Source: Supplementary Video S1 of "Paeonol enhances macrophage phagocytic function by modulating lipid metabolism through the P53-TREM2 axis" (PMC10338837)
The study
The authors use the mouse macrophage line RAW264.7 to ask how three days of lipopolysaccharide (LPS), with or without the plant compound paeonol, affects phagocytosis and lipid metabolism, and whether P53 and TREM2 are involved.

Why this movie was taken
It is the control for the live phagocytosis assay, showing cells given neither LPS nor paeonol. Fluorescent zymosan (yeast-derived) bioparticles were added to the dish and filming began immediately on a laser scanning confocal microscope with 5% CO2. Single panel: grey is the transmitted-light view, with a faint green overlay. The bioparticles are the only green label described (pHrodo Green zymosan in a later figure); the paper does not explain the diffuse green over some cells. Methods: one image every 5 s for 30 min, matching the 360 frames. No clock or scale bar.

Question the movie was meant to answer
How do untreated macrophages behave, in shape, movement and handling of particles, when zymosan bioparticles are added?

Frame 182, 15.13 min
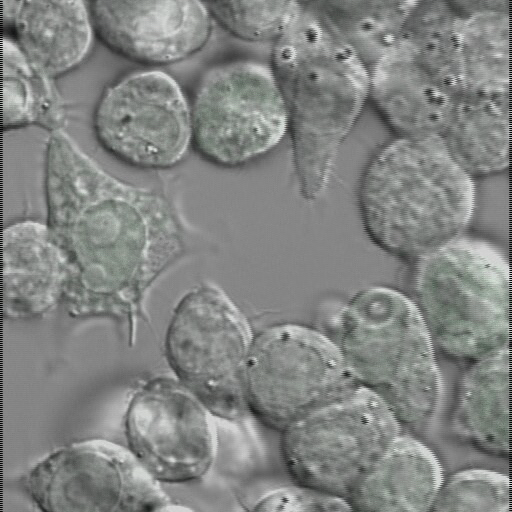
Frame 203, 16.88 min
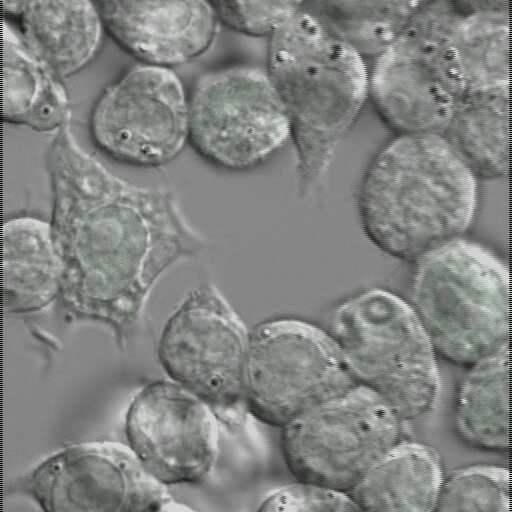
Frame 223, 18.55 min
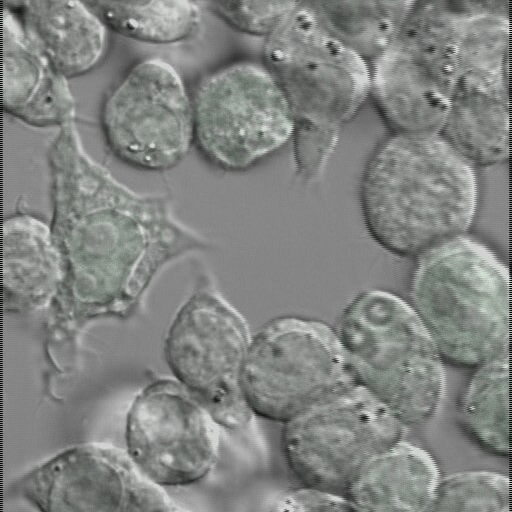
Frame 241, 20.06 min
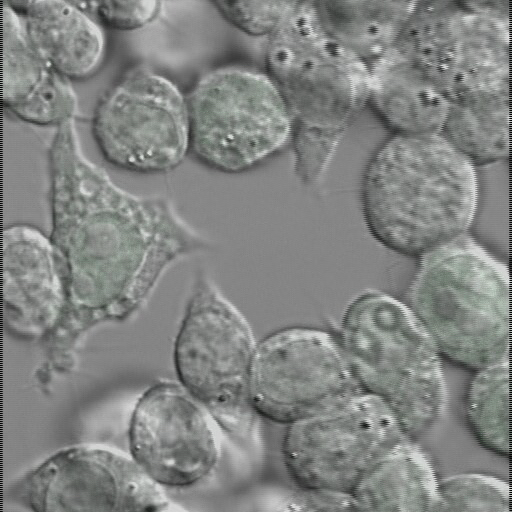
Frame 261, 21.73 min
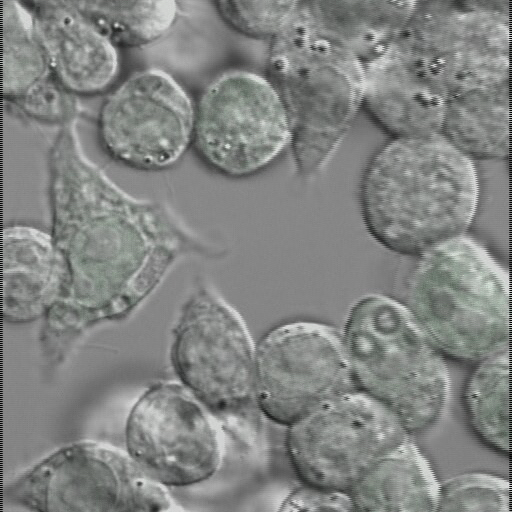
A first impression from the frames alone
A short intercellular strand persists and is later replaced by a broad web carrying diffuse label signal. Seen: a short straight strand crosses this gap by about 14.5 min, looks thicker and darker from about 18 to 24 min, and from about 26 min gives way to a translucent web with a concave lower edge, sharp by 29-30 min. The web appears to carry the same diffuse signal as the spread cell's cytoplasm. The notes describe this end of the cell only as a stalk that thins and refills. Inference: a membrane bridge guided a new lamella toward the oval cell, or the strand was the edge or tether of a sheet at another depth. Macrophages are known to form tunnelling nanotubes and other thin bridges, but continuity of cytoplasm is not shown, and the upper-left cell could own part of the strand.

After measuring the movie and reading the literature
Thin cell-to-cell strand, then a flat sheet
In one gap between two mouse macrophages a flat, faintly green sheet filled in after thin strands had been visible there, but a second strand between the same two cells gained no sheet, so nothing shows that a strand guides one.

The needed tests that cannot be run come first: depth, membrane continuity, actin and ownership need z-stacks, dyes or photobleaching. One test that could be run, whether a strand between these cells reliably gains a sheet, came out against the claim.

The late sheet is real. In one gap, green stays at background until about frame 300, then climbs to neighbouring cytoplasm level with half-rise at frames 313-315, about 26.2 min. The oval cell's rim was moving away, so the colour did not leak in from a closing gap. A dark lower edge is sharp by frames 348-360.

The strand needs correcting. A sharp fibre present from about frame 140 slides upward about 28 px, then drops and blurs at frames 178-185. What follows to about frame 295 is a broader, defocused band that deepens. It may be the same fibre at another depth, or the continuation of the upper-left cell's lower edge: the two rise together (r 0.92, reached by 5 of 151 placebo tracks), but their short-term changes are uncorrelated.

Did the strand become or guide the sheet? The order in time fits. Against it, the band breaks up at frames 294-302 and the sheet's edge lies 8-15 px lower. A second fibre between the same two cells is seen from frame 130 to 360 and gains no sheet, so the count is 1 of 2 strand sites. In three other movies strands occur in each, with no clear strand-to-sheet sequence.

I favour a plain lamella from the stalk, at about 63%. The stalk's bright margin moves from x 74 to 83 at frames 289-297, and green rises first at the stalk and then rightward to x 76 by frame 305. This evidence stops mid-gap: from x 80 to 108 green rises at once, low-level green enters from both sides, and a texture-flow test found no direction. Spikes on the oval flank and its near-equal green keep an oval-cell lamella, or a meeting of two, open. The third round cell and upper-left cell are unlikely: green about 2 against 4-5. The web's green therefore matches the spread cell, but does not identify it.

The source paper mentions only pseudopodia and phagocytosis. Filopodial contact followed by a lamellipodium is described in macrophages meeting bacteria, and nanotubes in a RAW 264.7 subline. This is one small example of familiar behaviour.

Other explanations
1. Lamella or spike fringe from the oval cell, or two lamellae meeting: about 26%. For: flank spikes from frame 300, near-equal green, simultaneous rise at x80-108. Against: earlier rise and margin movement on the stalk side.
2. Third round cell or upper-left cell owns the web: about 6%. Against: their green is about 2.1 and 1.9, web 4.3-5.0.
3. A bridge or nanotube that widened or guided the lamella: about 3%. For: order in time, n = 1. Against: the second strand between the same cells gained no web, 0 of 3 other movies, the band breaks up before the fill, and the web edge is elsewhere.
4. Pure focus, drift or compression artefact for the web: about 2%.
Separate question, what the band of frames 185-295 is: about 40% that it continues the upper-left cell's lower edge at another depth. For: roughly in line by eye, both rise, r 0.92; only 5 of 151 placebo tracks reach this r (10 of 151 in absolute value). Against: slow shared trends do this, 6-frame changes give r 0.13, and the edges diverge after frame 320.

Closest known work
Nearest opened: PMC3791455 (passages). J774 macrophages: stable filopodial contact with surface-bound E. coli is followed by a local lamellipodium. Same: thin contact, then sheet. Differs: bacterial target, repeated and tested; here a neighbouring macrophage, once, with a counter-example. Nothing firm is left as new beyond one example.
PMC5561213 (passages): a RAW 264.7 subline forms nanotubes, at least 8 um, actin-containing, above the substrate, from filopodia-like protrusions. Same: cell type, thin links. Differs: no depth, actin, transfer or scale here.
PMC4167701 (passages): lamellipodia advancing over filopodia shaft adhesions in fibroblasts.
PMC5024327, PMC6787037: search openings only.

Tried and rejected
Texture-flow direction in the web: no directed flow, though a known 2-px shift was recovered; the blank background also correlates near zero shift, so fixed pattern limits the test. Green onset by column: leftmost columns first, then simultaneous across x80-108; colour stored in coarse blocks. Ridge fit of the upper-left edge failed by jumping to vesicles; a path tracker replaced it, and a placebo showed the trend correlation is uncommon but not decisive (5 of 151). Temporal-difference map uninformative. The first drift estimate alternated by 2 px; smoothing reduced it to about 1.5 px or less. From frame 261 the automatic strand minimum follows a third cell's rim and was not used.

